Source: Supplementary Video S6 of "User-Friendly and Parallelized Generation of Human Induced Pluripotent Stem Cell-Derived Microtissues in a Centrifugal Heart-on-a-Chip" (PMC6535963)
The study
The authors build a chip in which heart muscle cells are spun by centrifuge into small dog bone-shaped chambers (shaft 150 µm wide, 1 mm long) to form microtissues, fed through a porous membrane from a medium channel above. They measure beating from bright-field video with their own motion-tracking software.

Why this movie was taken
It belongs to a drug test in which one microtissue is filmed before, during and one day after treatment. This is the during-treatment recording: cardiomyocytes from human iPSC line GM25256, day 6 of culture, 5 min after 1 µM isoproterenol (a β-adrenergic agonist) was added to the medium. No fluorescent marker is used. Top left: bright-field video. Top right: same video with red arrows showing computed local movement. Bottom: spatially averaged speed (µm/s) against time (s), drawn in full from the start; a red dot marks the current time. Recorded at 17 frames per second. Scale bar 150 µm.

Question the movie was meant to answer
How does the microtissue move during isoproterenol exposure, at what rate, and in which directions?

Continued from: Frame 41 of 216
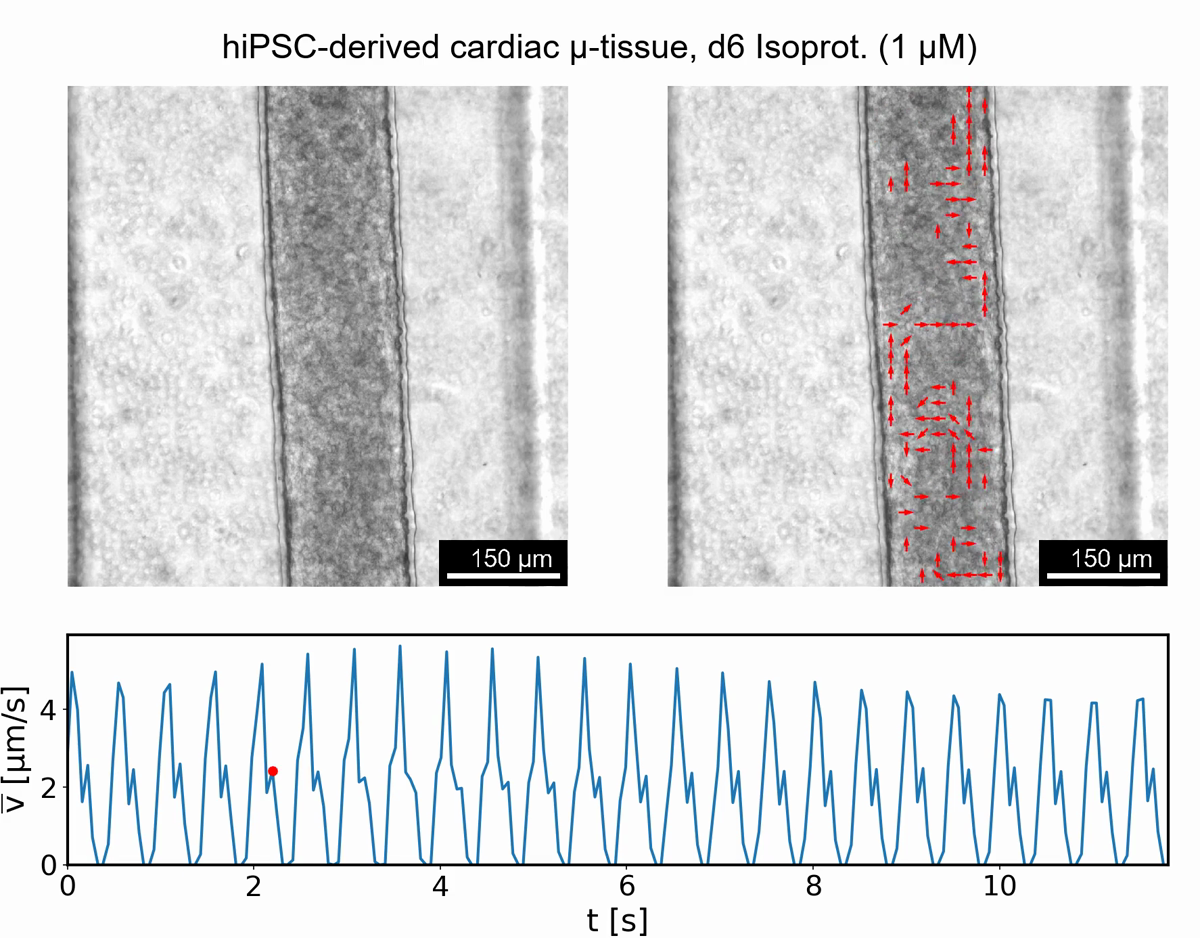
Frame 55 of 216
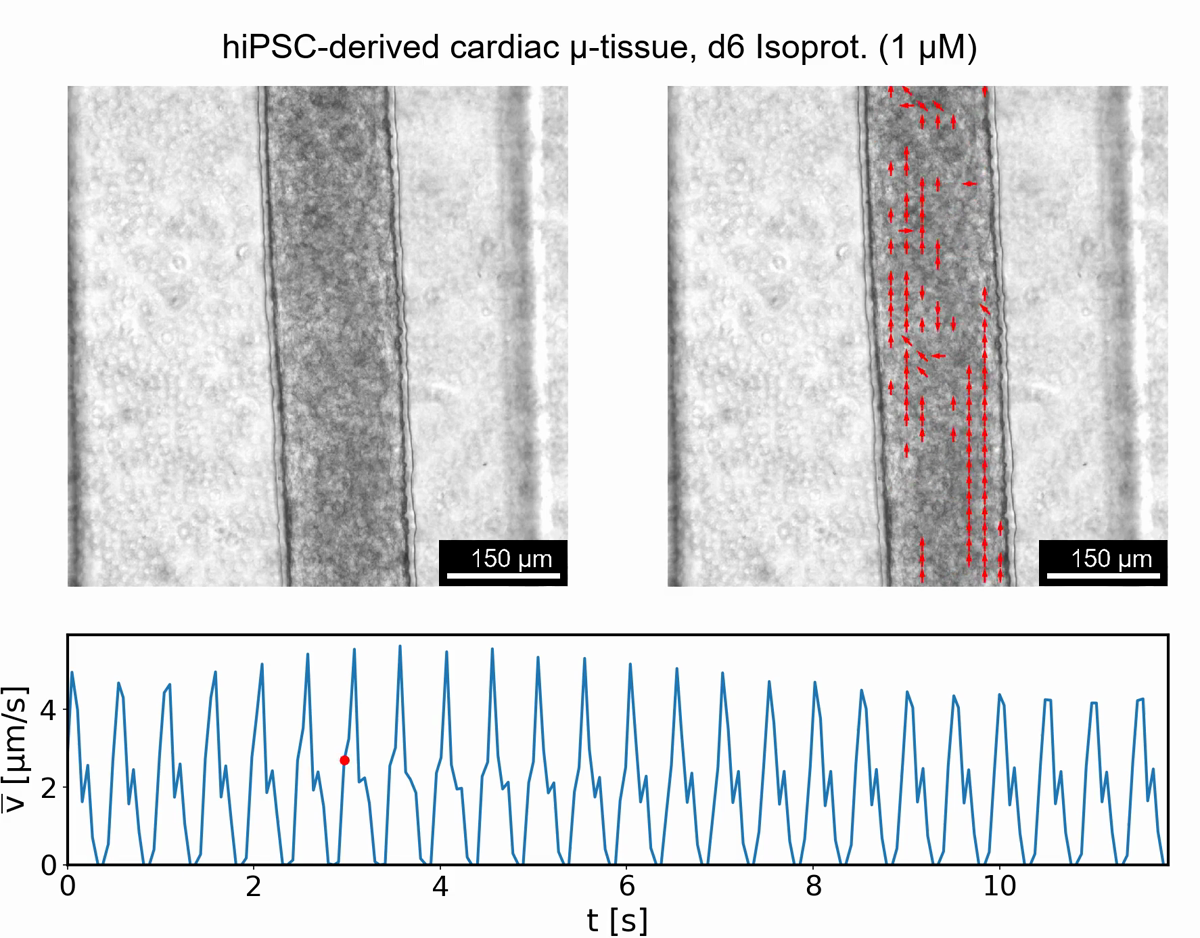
The tissue has finished one more beat and begun another, with rhythm and mechanical state unchanged: the upstrokes at 2.48 and 2.97 s match in mean speed (about 2.7 µm/s) and movement pattern, so the period remains about 0.50 s. Between them the cells stop near 2.80 s and barely stir at the upper end by 2.91 s, again resting for about 0.1 s.

Early contraction now looks like a tug-of-war. At 2.97 s cells along both walls move mainly upward; in the previous beat this same stage gave way to mixed directions, then largely downward motion near peak speed at 2.58 s. Over repeated beats, the most mobile wall cells are first carried about 0.5 µm up from their resting place and then swing back. Some pass it by up to 0.3 µm, so this is a real reversal of position. The inward convergence seen in earlier beats is therefore probably a snapshot of this swing.

Probably tissue beyond the upper end develops tension first and lower regions then overpower it; slow conduction along the whole tissue could contribute. The tissue makes the same upward-then-downward swing in the pre-drug recording, so the layout does not come from isoproterenol. The shoulder before the taller speed peak fits this two-step upstroke, sampled at a shifted phase, without requiring stronger contraction.

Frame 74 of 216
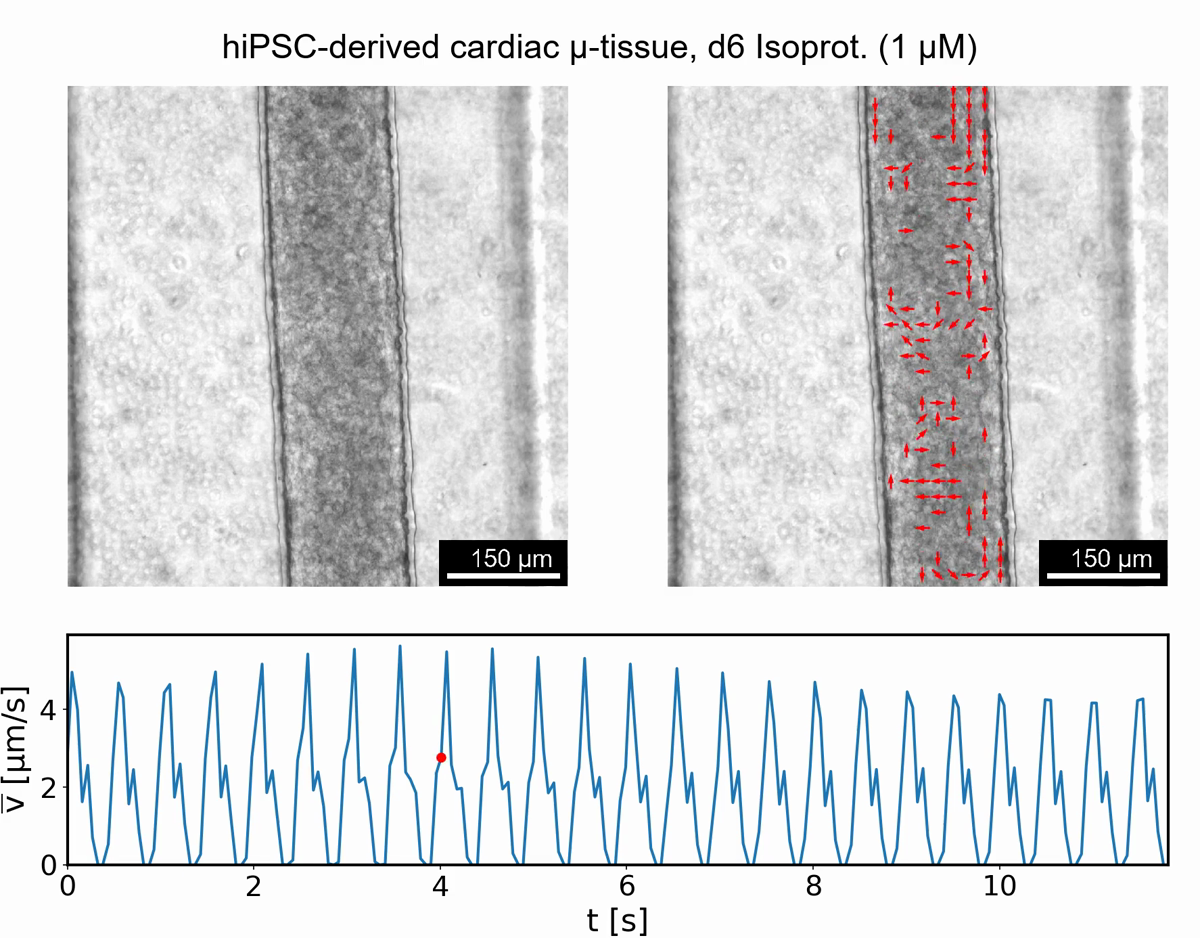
The tissue has completed two more beats and is in the next contraction, with rhythm and mechanical layout unchanged. The upward movement along both walls at 2.97 s returns at 3.96 s, and the mixed pattern at 4.01 s nearly repeats that at 3.52 s, so the period is still about 0.50 s and pacemaking is steady.

The latest two steps support the tug-of-war. In about 55 ms the cells pass from shared upward motion to upper-end cells moving downward along one wall, mid-tissue cells moving sideways or mixed, and only lower-end cells still rising. The shoulder, at about 2.8 µm/s, is therefore probably a handover: regions turn at slightly different moments, and the cells that are turning are briefly slow, which holds back the rise in mean speed before the peak.

The beat at 3.58 s reaches about 5.6 µm/s, the tallest of the trace, yet its relaxation peak is flattened into a shoulder. The cells travel about 0.97 µm in that beat, no more than the 0.96–0.97 µm of the beats before. The taller peak therefore fits a sample falling closer to the true maximum, not a growing drug effect on contraction.

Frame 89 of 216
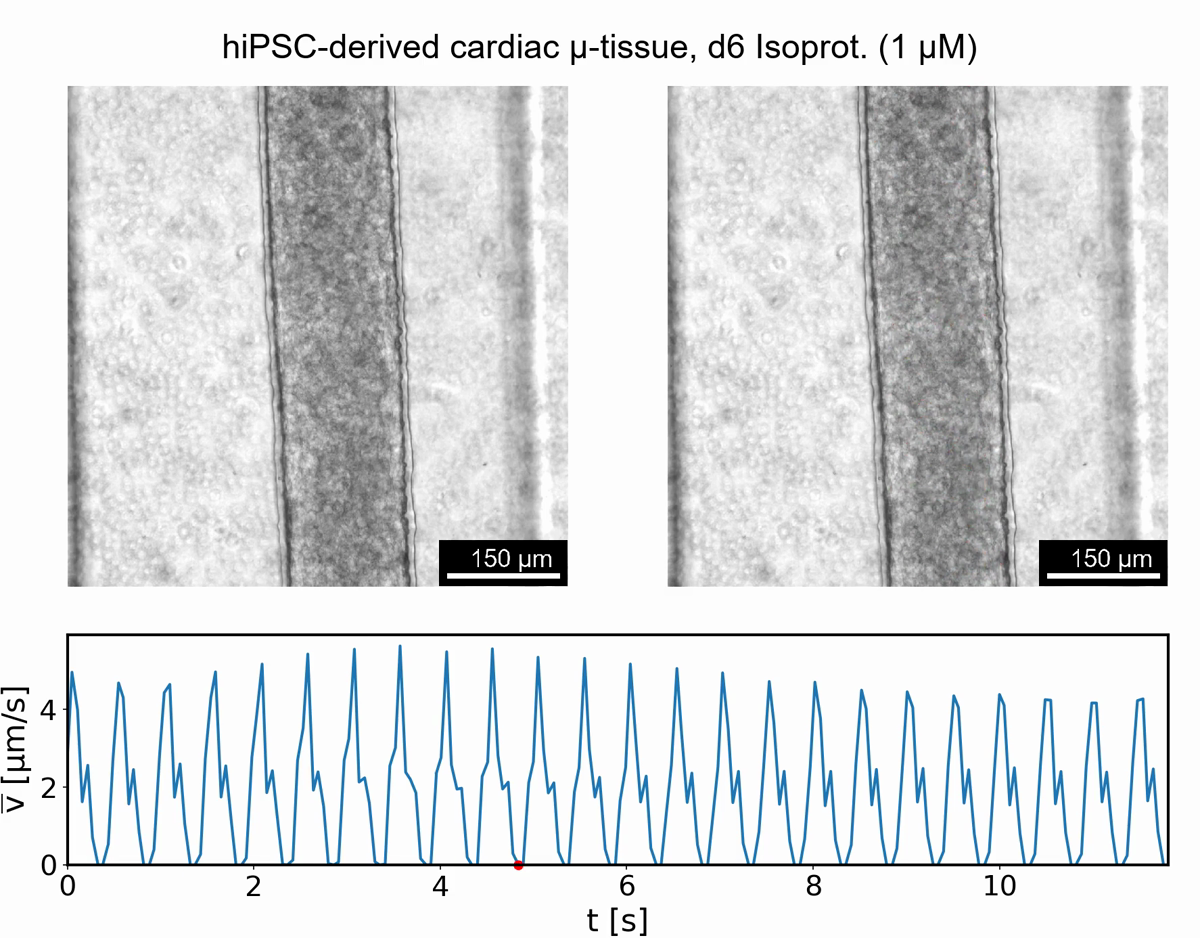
The tissue has finished the contraction in progress, completed one more full beat, and is again at rest at 4.84 s, one period of about 0.50 s after its rest at 4.35 s. The mixed handover at 4.01 s also recurs at 4.51 s, so pacing remains steady.

This beat shows the tug-of-war in sequence: cells along both walls move upward, regions reverse unevenly, mid-tissue cells run mainly downward just after peak speed, then recoil until only a few mid-tissue cells and lower wall cells still stir.

Summing mean speed gives roughly 0.75 µm of path during contraction but only 0.25 µm during relaxation. The cells return to within a few hundredths of a micrometre of their resting places, so much of the contraction path is back-and-forth movement that cancels. Contraction takes about 0.25 s and relaxation about 0.15 s. Before the drug the same tissue needed about 0.4 s for each, with a hold between them, so both phases are now shorter. That fits faster calcium cycling during β-adrenergic stimulation, but part of it may simply follow from the higher rate.

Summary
The packed cardiomyocytes beat together: pacemaking cells presumably fire, gap junctions spread the action potential, and calcium release and reuptake drive shortening and relaxation. None of these steps is imaged; the movie shows only motion. Upper-end cells stir first, moving upward (0.44 s). Cells along both walls then move upward (2.97 s), regions reverse unevenly (4.01 s), and mid-tissue runs mainly downward around peak speed, 4.1–5.6 µm/s. Recoil gives a second peak near 2.5 µm/s (0.22, 2.20 s), then detected motion stops (0.33, 4.84 s). Contraction lasts about 0.25 s, relaxation 0.15 s and rest about 0.1 s. The same sequence is still present near 11 s, without a missed or extra beat. Plotted peaks first dip, rise until 3.58 s, then fall. Most of that is shifting sampling phase, but distance moved per beat also declines slightly, from about 0.97 to 0.88 µm; falling shortening or focus drift could explain it.

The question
The tissue beats 24 times about 0.50 s apart, roughly 2 Hz or 120 per minute (about 113 if the stated 17 frames per second replaces the plotted clock). The study's other recordings show about 46 beats per minute before the drug and 47 the next day, so the rate rose about 2.6-fold during exposure and returned. This fits β-adrenergic stimulation. It is a large response: 10 µM isoproterenol for 60 min raised the rate by 31–46% in iPSC-cardiomyocyte ventricle models (PMC12004430). One tissue without a vehicle control cannot exclude other influences. Relaxation also shortened, from about 0.37 s before to 0.15 s, and was about 0.35 s the next day. Protein kinase A acting on phospholamban and troponin I would do this (PMC9870330), but so might the higher rate itself. Movement is mainly along the shaft near the walls: upward early (frame 55), mixed during handover (frames 1, 28), downward around peak speed (frame 3), and mainly upward in mid-tissue during recoil (frame 5), with sideways motion among inner cells. Frame 89 shows rest.

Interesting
First, the tissue reverses direction within a contraction. The most mobile wall cells are carried about 0.5 µm up, then swing back, some overshooting by up to 0.3 µm, before recoiling to rest. The same upward-then-downward swing occurs before the drug, so it belongs to the tissue's layout of force and attachment. Tissue beyond the upper end may pull first before other regions overpower it; slow conduction is an alternative. The reversal is well supported, its cause is not. Fast calcium or voltage imaging of the whole dog bone, with force readout, would separate them.

Second, the cells move less per beat during exposure: the path is about 0.9 µm, against 2.8 µm before and 2.6 µm the next day, and peak speed is also lower. A drug expected to strengthen contraction thus goes with smaller motion. Perhaps short cycles leave too little time to shorten or to reload calcium stores; image contrast also differs between recordings, and motion is not force. Pacing the tissue at 2 Hz without the drug, with force and calcium measured, would test this. My confidence in the smaller motion is moderate, in its cause low.

Third, the beat is very regular: intervals stay within about 0.494–0.505 s, drifting slowly rather than jumping. One dominant pacemaker probably controls the tissue; I am confident about regularity, less about its source. Optical mapping and gap-junction block would test it.

Fourth, cells near the walls move along the shaft about twice as far as inner cells, which move sideways somewhat more. Wall contact may align myofibrils, but wall friction or image contrast could contribute; my confidence is low to moderate. Staining α-actinin in the same tissue and comparing sarcomere angle with motion would test it.

